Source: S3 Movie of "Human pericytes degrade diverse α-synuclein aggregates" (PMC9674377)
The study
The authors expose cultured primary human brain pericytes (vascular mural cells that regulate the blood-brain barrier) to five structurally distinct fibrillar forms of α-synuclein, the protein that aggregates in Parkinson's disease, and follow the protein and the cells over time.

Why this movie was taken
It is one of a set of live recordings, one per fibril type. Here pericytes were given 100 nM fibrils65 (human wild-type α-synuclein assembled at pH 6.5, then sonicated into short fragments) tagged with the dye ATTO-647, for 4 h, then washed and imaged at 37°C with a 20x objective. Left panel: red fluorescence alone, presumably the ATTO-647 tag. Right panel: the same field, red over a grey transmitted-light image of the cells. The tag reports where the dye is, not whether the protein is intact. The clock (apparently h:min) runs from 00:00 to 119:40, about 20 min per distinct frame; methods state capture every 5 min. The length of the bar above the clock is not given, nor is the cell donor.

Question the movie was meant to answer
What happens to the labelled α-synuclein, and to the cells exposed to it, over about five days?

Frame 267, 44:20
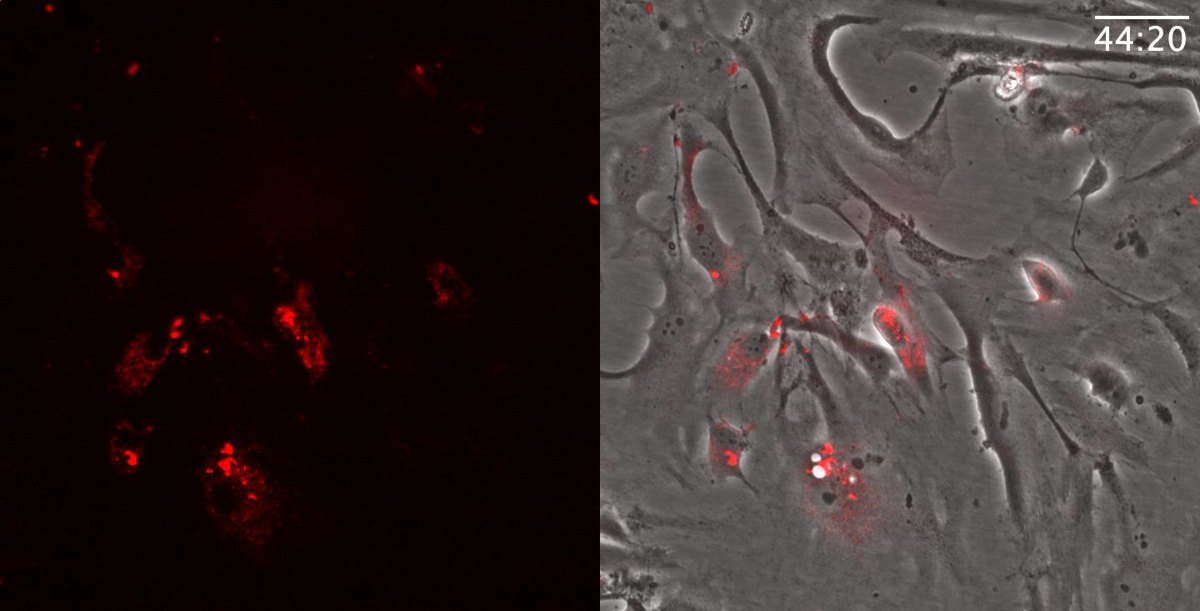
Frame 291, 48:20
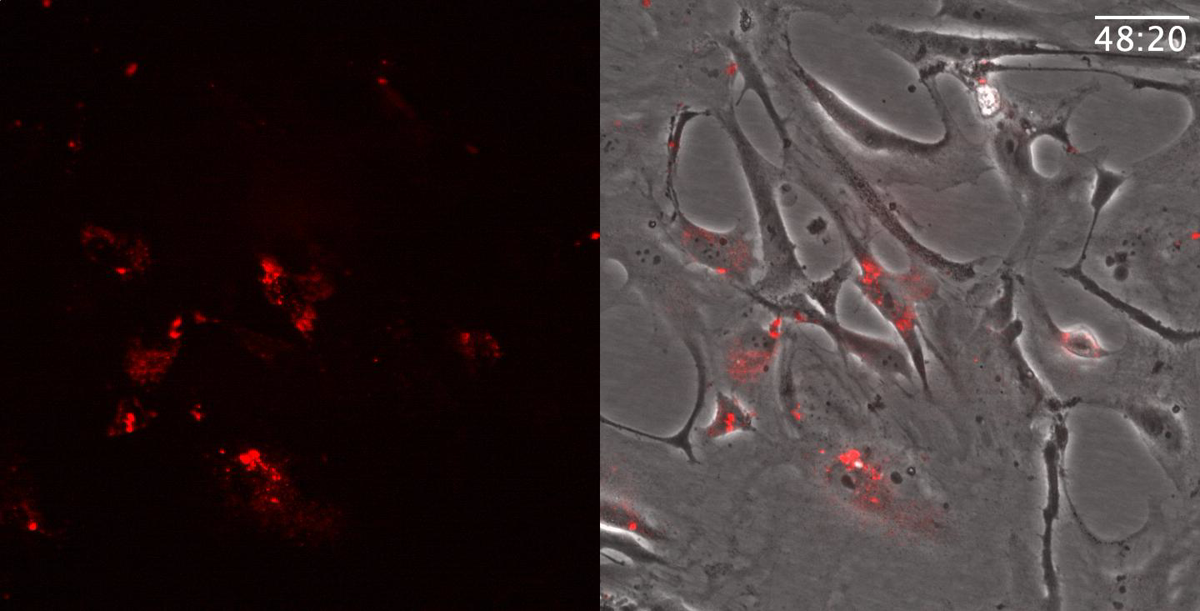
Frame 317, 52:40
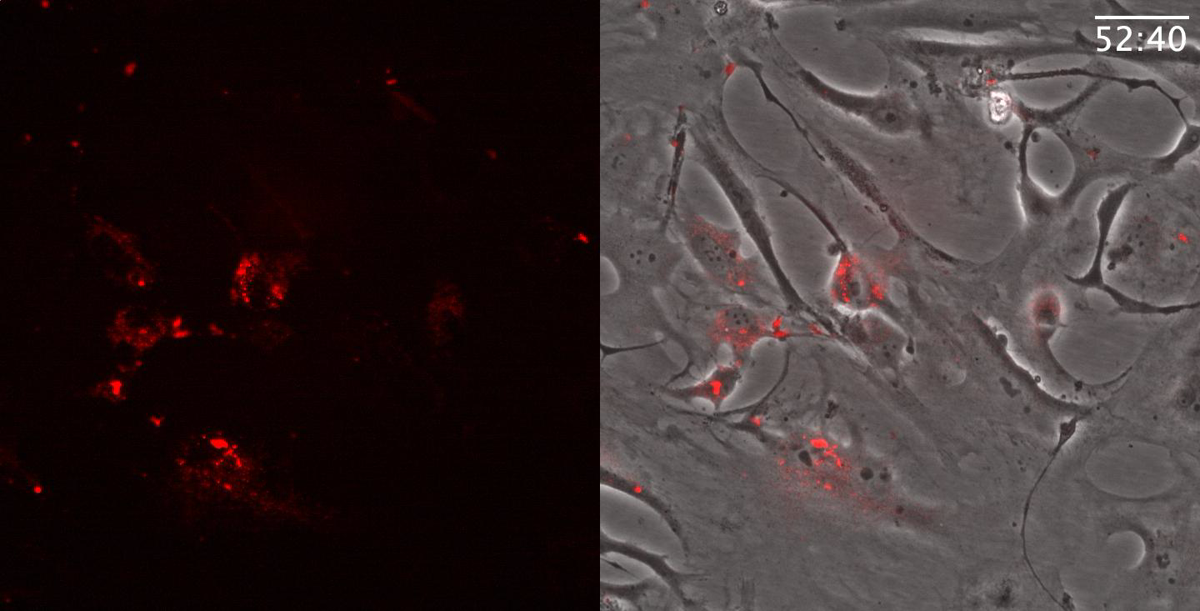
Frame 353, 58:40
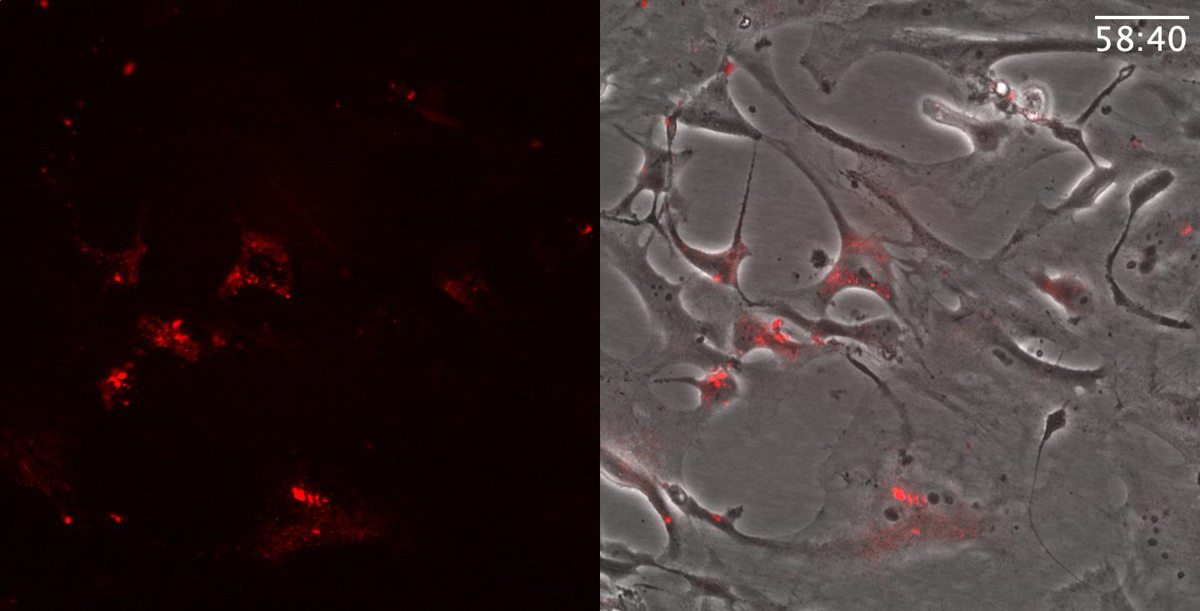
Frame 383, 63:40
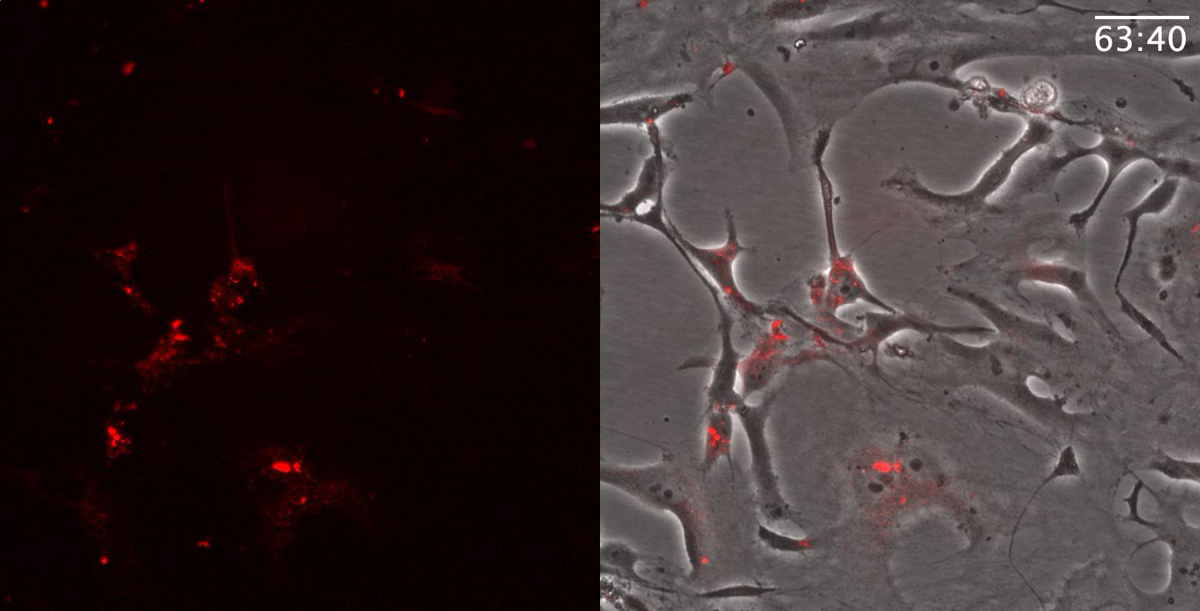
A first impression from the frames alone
A mobile intercellular clump becomes pinned for about 76 h while its likely hosts leave. Seen: the clump starts near the tip of the middle chain cell, beside the stretched strand joining it to the central pair. It drifts with that process until about 43:00, then barely moves to the end, although cells stretch, encircle a gap, overlap it and separate from it. Inference: aggregated α-synuclein may be left on a retraction fibre, anchored process remnant or migrasome-like deposit, so a motile pericyte could lay down a long-lived extracellular or anucleate reservoir. In other cell types, migrating cells leave vesicle-bearing retraction fibres; this is not shown for the clump here.

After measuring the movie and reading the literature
Tagged clump stays put as cells come and go
In one movie, one large clump of dye-tagged α-synuclein, overlying a small dark body with no visible nucleus, stopped moving at about 43 hours and stayed in place for the remaining 76 hours while nearby pericytes overlapped it, touched it and moved away.

One of one clump examined does what the first reader described: it stops at about 43 h and stays to 119:40. Whether it lies outside living cells needs a membrane marker, nuclear stain or electron microscopy, none of which exists here.

The clump's upper lobe moves about 40 px between frames 207 and 255 while particle A moves about 1 px. From frame 261 to 719 it keeps within 5.5 x 4.1 px. Evidence against perfect stillness: particles A and B creep 7-8 px, B also moved before pinning, and debris D shifts 4.3 px in y relative to the clump. Stillness is therefore good to about 6 px. The same tracker follows a clump in a nucleated cell over some 66 px.

The tag matches a compact dark body without a visible nucleus. It is clearly apart from cell bodies for only a few hours, around frames 547-561, and even then thin strands join it to neighbours. A nucleated cell overlaps it at frames 301-361 and again for about 15 h at 573-665; when the cell moves away, tagged area returns from 348 to 245 px, against 222 before. The cell did not carry it off.

The proposed origin is not supported. The dark body was already there at 25-27 h and moved with cells before sticking, so it was not laid down at 43 h, and by eye it is as large as a nucleus, unlike a migrasome. A stuck cell fragment or dead-cell residue is my preferred reading (about 55%); an anchored part of a living cell is the main rival (about 30%). No cell was seen dying to make it.

It should not be widened. A second tagged dark body nearby shifts up to about 20 px. Long-lived spots occur in 3 of 5 other movies opened, with S4 negative and S6 unanalysed, but only one object, in S2, looks similar. Unlabelled debris is nearly still too, so nothing here is specific to α-synuclein, and brightness cannot show that the protein persists, because particle A brightens 1.7-fold.

The paper text and Figs 1, 2, 3 and 6 do not report it; Figs 4, 5, S1 Fig and the blot file were not opened. The nearest paper I opened, PMC5322400, shows transfer between pericytes along strands; what remains new is a single long track of a stationary tagged body. Anchored remnants of dying cells are known (PMC12528690, abstract only).

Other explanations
1. Clump in an anchored process tip or adhesion still continuous with a living cell: about 30%. For: strands throughout, a thin process from the middle chain cell into it at frames 541-575, and fusion of its outline with that cell at 301-361. Against: it does not follow that cell when it moves off at 667-673.
2. Retraction fibre or migrasome laid down by a motile pericyte at pinning: about 4%. Against: the dense body existed some 16 h earlier and moved; by eye it is about nucleus-sized, and migrasomes are micron-scale (established knowledge). The scale bar has no stated length, so size is only relative.
3. Input fibril aggregate never internalised, stuck to cells and dish: about 8%. For: tag spots at time 0 in S5; clumped fibrils65 in Fig 1A. Against: at frames 211-250 the dark body is larger than the tag.
4. Stage, display or frame artefact: about 3%. Against: cells move around it, the tracker follows moving clumps, no repeated frames.

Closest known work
Nearest paper opened: PMC5322400 (keyword passages), same group: α-synuclein transfer between human brain pericytes through nanotubes. Same: cells, protein, strands between separating cells. Differs: the passages describe particles received by cells, not a body pinned to the dish. What is left: one 76 h track of a stationary tagged body.
Nearest in idea, not opened, abstract only: PMC12528690, apoptotic cells leave a membrane-encased footprint tightly anchored to the substrate. Same: an anchored remnant. Differs: abstract has no α-synuclein; here no death was seen and the body moved before sticking.
Not opened, abstracts only: PMC5719970 and PMC8527836, aggregate sharing by nanotubes in astrocytes and microglia; PMC7617726 and PMC9023195, migrasomes on retraction fibres.
PMC9674377 (opened): source, does not report it in what I read.

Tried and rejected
Whole-image phase correlation for drift: follows cell flow (about 64 px y, 27 px x), rejected. Spot C as a fixed mark: its position jumps. B before frame 261: it moves. Intensity as evidence of resistance to breakdown: A brightens 1.7-fold. Origin before about frame 111: the whole-clump track jumps between objects, so the first host is unknown. Generalising from pixel persistence: S1 and S5 spots do not show anucleate hosts, S4 has none, and the second tagged body in S3 is not strictly pinned.

